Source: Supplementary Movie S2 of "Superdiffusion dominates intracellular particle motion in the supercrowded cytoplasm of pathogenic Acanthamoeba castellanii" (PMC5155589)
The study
The authors film living A. castellanii trophozoites, a free-living amoeba and human pathogen, at high speed. They track the cell's own particles (vesicles and granules, a few hundred nanometres to several micrometres) and test how cell locomotion, actin, microtubules and myosin II relate to their motion.

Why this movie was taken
The file has no descriptive caption. From the order of the movies and text it is probably the amoeba treated with 50 µM blebbistatin, a myosin II inhibitor, filmed right after the drug was added; this is not certain, and it could be another condition (untreated, recovered, latrunculin A or nocodazole). One panel, one amoeba on a flat culture surface, phase contrast, no fluorescent marker; grey levels reflect optical density and thickness, and a bright halo at the cell edge is a phase contrast effect. The paper's recordings were made at 80 to 99 frames per second for at least 30 s; the playback timing of this file is not stated. No clock is printed. Scale bar 10 µm.

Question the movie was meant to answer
How do the amoeba and the particles inside it behave over time under this condition?

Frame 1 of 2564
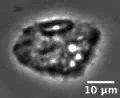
This is a single Acanthamoeba trophozoite, about 32 by 21 µm, spread on a flat surface. Normally, actin polymerising under the membrane pushes out the leading pseudopod and spiky acanthopodia, while myosin II contracts the cortex and pulls up the rear. Inside, vesicles, food vacuoles, lipid droplets and granules crowd the cytoplasm. They can be carried by motors on actin or microtubules, swept along by cytoplasmic flow, or jostled by thermal and motor-driven fluctuations. If this is the blebbistatin recording, which is probable but not certain, it tests how far crawling and particle motion depend on myosin II. The inhibition may be incomplete: in vitro, Acanthamoeba myosin II needs about 83 µM blebbistatin for half-inhibition, against 0.5–5 µM for Dictyostelium and vertebrate non-muscle myosin II (PMC4886532).

At this moment the amoeba is adherent and irregularly polygonal, neither rounded up nor visibly blebbing, and no broad clear pseudopod marks a front. Its cytoplasm is densely packed: three compact bright bodies, 2–3 µm across, cluster in one half and are probably vacuoles or refractile droplets. A grey disc within a paler zone near the centre could be the nucleolus inside the nucleus. The elongated dark-rimmed structure along one margin, about 12 µm long, may be a large vacuole or a thick cytoplasmic fold. One frame cannot show whether anything is moving, so these bodies serve as landmarks.

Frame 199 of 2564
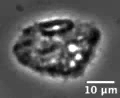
The amoeba is neither crawling nor visibly redistributing its contents: no pseudopod or acanthopodium advances, no edge retracts, and the three bright bodies, the elongated dark-rimmed structure and the putative nucleolus keep their relative positions to within about 0.1 µm. Even the fine texture between them persists, so no cytoplasmic stream or directed run of an organelle is visible. A particle in the medium, meanwhile, shifts by about half a micrometre.

If the file keeps every recorded frame, this interval is only about 2–2.5 s, too short to call locomotion arrested. Still, active transport or streaming in a freely moving amoeba could shift particles noticeably in that time; in the study's first movie, where the amoeba crawls, much of the cytoplasm has rearranged after as many frames. The large bodies are therefore probably caged by crowded organelles and the actin network, with little motor-driven agitation. That would fit myosin II inhibition, but does not identify it: actin disruption or general impairment could look similar, and blebbistatin is not expected to block myosin I or microtubule motors directly.

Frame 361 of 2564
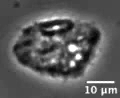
The amoeba still holds its shape and its internal layout: no edge advances or retracts, and the three bright bodies, the elongated dark-rimmed structure and the putative nucleolus stay where they were. A small particle in the medium outside the cell, however, shifts by roughly 1.5 µm over the same interval, by drift or diffusion. Time is therefore passing and micrometre-scale motion is detectable, so the stillness of the cell's contents is not just a frozen recording.

The contrast supports the caging suggested earlier: organelle crowding and the actin network probably hold the large bodies in place, and motors are not moving them over visible distances. If all frames were kept, this adds about 1.6–2 s, for a total near 4 s. A vigorously crawling amoeba would probably show some edge movement by now, but a pause remains possible, and smaller granules may be fluctuating below the resolution. Myosin II inhibition is consistent with this but not demonstrated.

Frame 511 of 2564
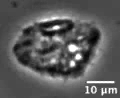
The amoeba remains stationary, with no new pseudopod or rear retraction, and its large inclusions stay locked in place: the three bright bodies, the elongated dark-rimmed structure and the putative nucleolus show no measurable displacement. The particle in the medium, meanwhile, has moved about another 0.7 µm.

Between the large bodies, the cytoplasm keeps its pattern, including the dark band beside the putative nucleolus, so neighbouring granules are not exchanging places. No particle makes a directed run.

If all frames were kept, the stillness now spans about 5–6 s. That makes sustained streaming or fast crawling unlikely here, and fits organelles confined in a crowded, weakly agitated cytoplasm. Losing myosin II contraction could probably contribute. Simple rest explains less well why the contents are still: in the study's fifth movie, whose condition is also not stated here, an amoeba that keeps its outline still moves vesicles by a micrometre or more, though over a longer span.

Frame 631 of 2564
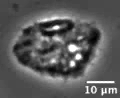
The amoeba stays in the same quiescent state: no edge protrudes or retracts, and neither its large inclusions nor the putative nucleolus is carried anywhere. The restraint also reaches smaller contents, since faint granules of roughly 1 µm beside the three bright bodies keep their places.

The particle outside the cell shifts by about another 0.7 µm, roughly what Brownian motion in water would give a body its size in the estimated 1.2–1.5 s. Granules inside are held far more tightly, but a very viscous cytoplasm could slow them as effectively as an elastic actin cage, and stillness this brief cannot separate the two. Motors evidently add no visible transport. Loss of myosin II activity could contribute, but a resting or impaired cell is not excluded.

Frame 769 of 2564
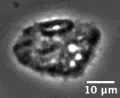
The amoeba is still quiescent: its margin neither protrudes nor retracts, and the three bright bodies, the putative nucleolus and the roughly 1 µm granules around them keep their places. One faint granule beside the bright bodies has dimmed slightly and gradually since the early frames, perhaps by settling out of focus by a small fraction of its width. The particle in the medium shifts by about another 0.6–0.7 µm.

The elongated dark-rimmed structure also keeps its size, shape and orientation. It is therefore neither being rotated by surrounding flow nor visibly filling or emptying. In Acanthamoeba, the contractile vacuole typically fills over tens of seconds and then expels its contents abruptly. No such expulsion is seen, though the estimated 8–10 s elapsed so far could fall between two.

The longer stillness strengthens the case that motors are not driving visible transport, probably with crowding and the actin network restraining the organelles. It still cannot separate myosin II inhibition from rest, or even from a generally impaired cell.

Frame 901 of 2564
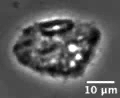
The amoeba remains quiescent, with its margin and large inclusions in place. The three bright bodies move neither relative to one another nor together as a group, so there is no sign of organelle hopping, of flow carrying the cytoplasm, or of the cell body sliding over the substrate. The slight mottling of the putative nucleolus is no larger than the flicker between frames.

If all frames were kept, about 9–11 s have now passed. Acanthamoeba trophozoites in other work crawl at several tenths of a micrometre per second, so a migrating cell would probably have advanced by micrometres. Locomotion is therefore absent here, whether through myosin II inhibition, rest or impairment.

The particle in the medium shifts only about 0.2 µm this time, so this interval offers little of the earlier inside–outside contrast. Its uneven pace suits Brownian motion better than steady drift, although slowing near the substrate is possible.

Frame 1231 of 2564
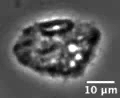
The amoeba remains stationary through this longer interval, roughly 3.3–4.1 s if every frame was kept. Its margin does not advance or retract, and the three bright bodies, the faint granules beside them and the elongated dark-rimmed structure hold their places. Slight changes in cytoplasmic texture are no larger than flicker.

The quiet period now totals about 12–15 s, which helps with the mechanism. Even a passively diffusing body should wander further with time, yet the bright bodies stay within about 0.1 µm. Free bodies of their size in water would be expected to move about 2 µm along each axis in this time, so a purely viscous cytoplasm would have to be hundreds to thousands of times more viscous than water. Elastic caging by actin and neighbouring organelles is therefore more likely than moderate viscosity alone. Extremely high viscosity remains possible.

The medium particle shifts by a net 0.8 µm or so. Loss of myosin II-driven agitation could deepen the confinement, but rest or impairment are not excluded.

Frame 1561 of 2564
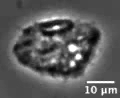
The amoeba stays quiescent, now for about 16–20 s if every frame was kept. The three bright bodies, the putative nucleolus and the elongated dark-rimmed structure hold their places, with no organelle run or vacuole expulsion. The particle in the medium wanders out and partly back, ending about 0.7 µm away, which supports Brownian motion over steady drift.

The cell edge is as inactive as the interior: the short, jagged projections along one margin, perhaps small acanthopodia or retraction fibres, neither lengthen nor withdraw measurably. Blebbistatin should not directly stop actin polymerisation, and in many other cell types protrusion and ruffling continue under it. If this is the blebbistatin recording, losing myosin II contraction alone therefore does not easily explain such a still edge. Probably actin assembly is also quiet, through rest, general impairment or an indirect drug effect; latrunculin would be another route if the condition is misassigned.

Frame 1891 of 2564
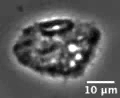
The amoeba stays quiescent, now for about 19–24 s if every frame was kept: neither the margin nor the three bright bodies, the putative nucleolus or the neighbouring granules move measurably. The elongated dark-rimmed structure also keeps its outline and its bright core. A contractile vacuole in mid-filling would probably have swollen by now, so this structure is probably something else, unless water pumping has slowed or stopped.

Such stillness means that motor-driven agitation of the cytoplasm is weak, or that the cytoplasm is too stiff for active forces to displace its contents. Work on mammalian cells does not settle which role myosin II plays: blebbistatin or ATP depletion steadies organelles in T cells (PMC8508806), but in fibroblasts blebbistatin did not significantly change the motion of embedded beads (PMC2737638). Phase contrast cannot separate these causes from a resting or impaired state.

The particle in the medium moves about 1.6 µm toward the cell in a mostly one-way course. This weakens my earlier preference for Brownian motion over drift; a slow current may contribute, although nothing inside the amoeba follows it.

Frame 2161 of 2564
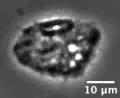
The amoeba's body remains quiescent, now for about 22–27 s if every frame was kept, but one change appears at its edge: beyond one of the short projections on the jagged margin, a faint thread becomes visible over about 3 µm outside the cell around frame 1930 and stays. It darkens along its length within about a second, with no tip seen advancing. This suggests an existing acanthopodium, retraction fibre or attached strand coming into focus rather than a projection growing by actin assembly. The margin, the three bright bodies, the dark-rimmed structure and the granules around the putative nucleolus hold their places.

The cell also keeps its spread, angular outline, without rounding up, blebbing or flattening further. Adhesion to the surface and the cortex under the membrane therefore probably remain intact, which argues mildly against extensive actin loss, although a slow response to latrunculin could be missed. Blocked myosin II contraction could leave such a static shape, but so could rest.

The particle in the medium moves a net 1.1 µm or so, again mostly toward the cell. A slow current plus Brownian jitter now seems likelier than Brownian motion alone, making this particle a poorer measure of free diffusion than I assumed earlier.

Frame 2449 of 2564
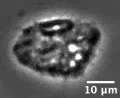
The amoeba stays quiescent to nearly the end of the recording: its margin, the three bright bodies, the dark-rimmed structure and the putative nucleolus all hold their places, and changes in the texture between them are within flicker. The faint thread beyond the jagged margin persists and wavers sideways by perhaps half a micrometre, as a slack strand in the medium would, while its base stays put. If every frame was kept, about 25–31 s have passed. The whole file would then last 26–32 s, close to the paper's 30 s minimum, which makes that time estimate more credible.

Over this span neither crawling, streaming nor an organelle run is visible. Myosin II inhibition could remove rear contraction and much of the cytoplasm's agitation, but the nearly still edge suggests that actin-driven protrusion is also quiet, so impairment or an unusually deep rest remain open. Motion of tens of nanometres is at the limit of what this recording can show.

The particle in the medium lingers, then shifts about 0.9 µm toward the cell, still consistent with jitter plus slow drift.

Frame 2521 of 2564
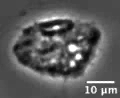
The amoeba's body is as quiescent as it began: over this interval, about 0.7–0.9 s if every frame was kept, neither its margin nor the three bright bodies, the dark-rimmed structure or the putative nucleolus moves measurably. The faint thread beyond the jagged margin shows more strongly and a little farther out, but nothing in the cell moves with it. The particle in the medium shifts roughly another 0.6 µm, mostly along the cell margin.

The cell therefore shows no crawling, streaming or large organelle run at any point sampled, and its contents are probably held by crowding and the actin network.

If this is the blebbistatin recording, the amoeba's behaviour is compatible with myosin II being needed for both locomotion and particle motion. One still cell cannot prove that, especially as 50 µM may only partly inhibit this amoeba's myosin II; movement in matched untreated amoebae, or its return after drug washout, would separate inhibition from rest or damage.

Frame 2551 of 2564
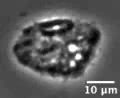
The amoeba is unchanged over this last interval, about 0.3–0.4 s if every frame was kept: its margin, the three bright bodies, the putative nucleolus and the elongated dark-rimmed structure all hold their places, so neither crawling nor organelle transport begins before the recording ends. The faint thread outside the cell weakens again but does not vanish, as a loose strand moving through focus would, and the particle in the medium shifts about 0.2–0.3 µm.

The fine texture of the cytoplasm matches that of the first frames almost as well as it matches its own state a fraction of a second earlier. Compression redraws the picture about every 15 frames, so quicker jitter can be hidden, but granules that wandered would reappear displaced at a later redraw. The confinement therefore extends beyond the large inclusions to the smaller granules that can be resolved. Whether myosin II inhibition, rest or impairment causes it remains unresolved.

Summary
An Acanthamoeba trophozoite normally crawls by actin-driven protrusion and myosin II-driven contraction, while motors, cytoplasmic flow and thermal agitation move the particles in its crowded cytoplasm. This amoeba, about 32 by 21 µm, did none of this visibly. It stayed spread and angular from frame 1 to frame 2551, about 26–32 s if every recorded frame was kept, without crawling, retracting, rounding up or blebbing. Its three bright bodies and the elongated dark-rimmed structure kept their places within about 0.1 µm, and the resolvable granules within about 0.15 µm. The one change at the edge was a faint thread, about 3 µm long, that became visible beyond a short projection around frame 1930, probably by coming into focus.

A particle in the medium moved by micrometres, away from the cell early (about frames 250–500) and toward it from about frame 1450, probably by Brownian jitter plus drift, so the recording was not frozen. The inclusions are probably held by organelle crowding and the actin network. Compression redraws the picture only every 15 frames or so and may hide quick jitter, but granules that wandered would have reappeared displaced, and they did not.

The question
The movie answers the question partly. The amoeba did not crawl, and its inclusions were neither streamed nor transported over visible distances; comparing frames 1, 511, 1231, 2161 and 2551 shows this clearly. The study's other four recordings differ: all show inclusions displaced by a micrometre or more, even the fifth, whose amoeba keeps its outline. Rest from crawling alone therefore does not easily explain such still contents. Vesicles too small to resolve cannot be judged here and need tracking of the raw recording.

The cause is not shown. If this is the blebbistatin recording, the stillness is compatible with myosin II being needed for locomotion and much of the particle motion. Against a simple reading, Acanthamoeba myosin II is half-inhibited in vitro only at about 83 µM (PMC4886532), above the 50 µM used. General impairment, deep rest, or another drug if the condition is misassigned could look the same. Matched untreated cells and recovery after washout would be needed.

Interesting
First, the cell edge is almost as still as the interior, apart from the faint thread. Blebbistatin should not directly stop actin polymerisation, so assembly may also be quiet, or the cell may be damaged. I am confident of the stillness, not the cause. Imaging a live actin probe before, during and after treatment, with a viability check, would test this.

Second, the 2–3 µm bright bodies stay within about 0.1 µm, whereas free diffusion in water would carry them about 3 µm along each axis in this time. Strong restraint is certain, unless the cell is dead and stiffened; viscosity alone would have to be about a thousand times that of water, so elastic caging is likelier but still inferred. Tracking whether their mean squared displacement plateaus, with and without latrunculin, or pulling them with optical tweezers, would help.

Third, no contractile vacuole visibly fills or empties, and the dark-rimmed structure does not swell. In Acanthamoeba, contractile vacuole function has been linked to myosin-IC rather than myosin II (PMC10693453), so a real halt would point to a broader effect. The recording may simply fall between expulsions; my confidence is low. Several minutes of imaging with a vacuole marker and osmotic challenge would decide.

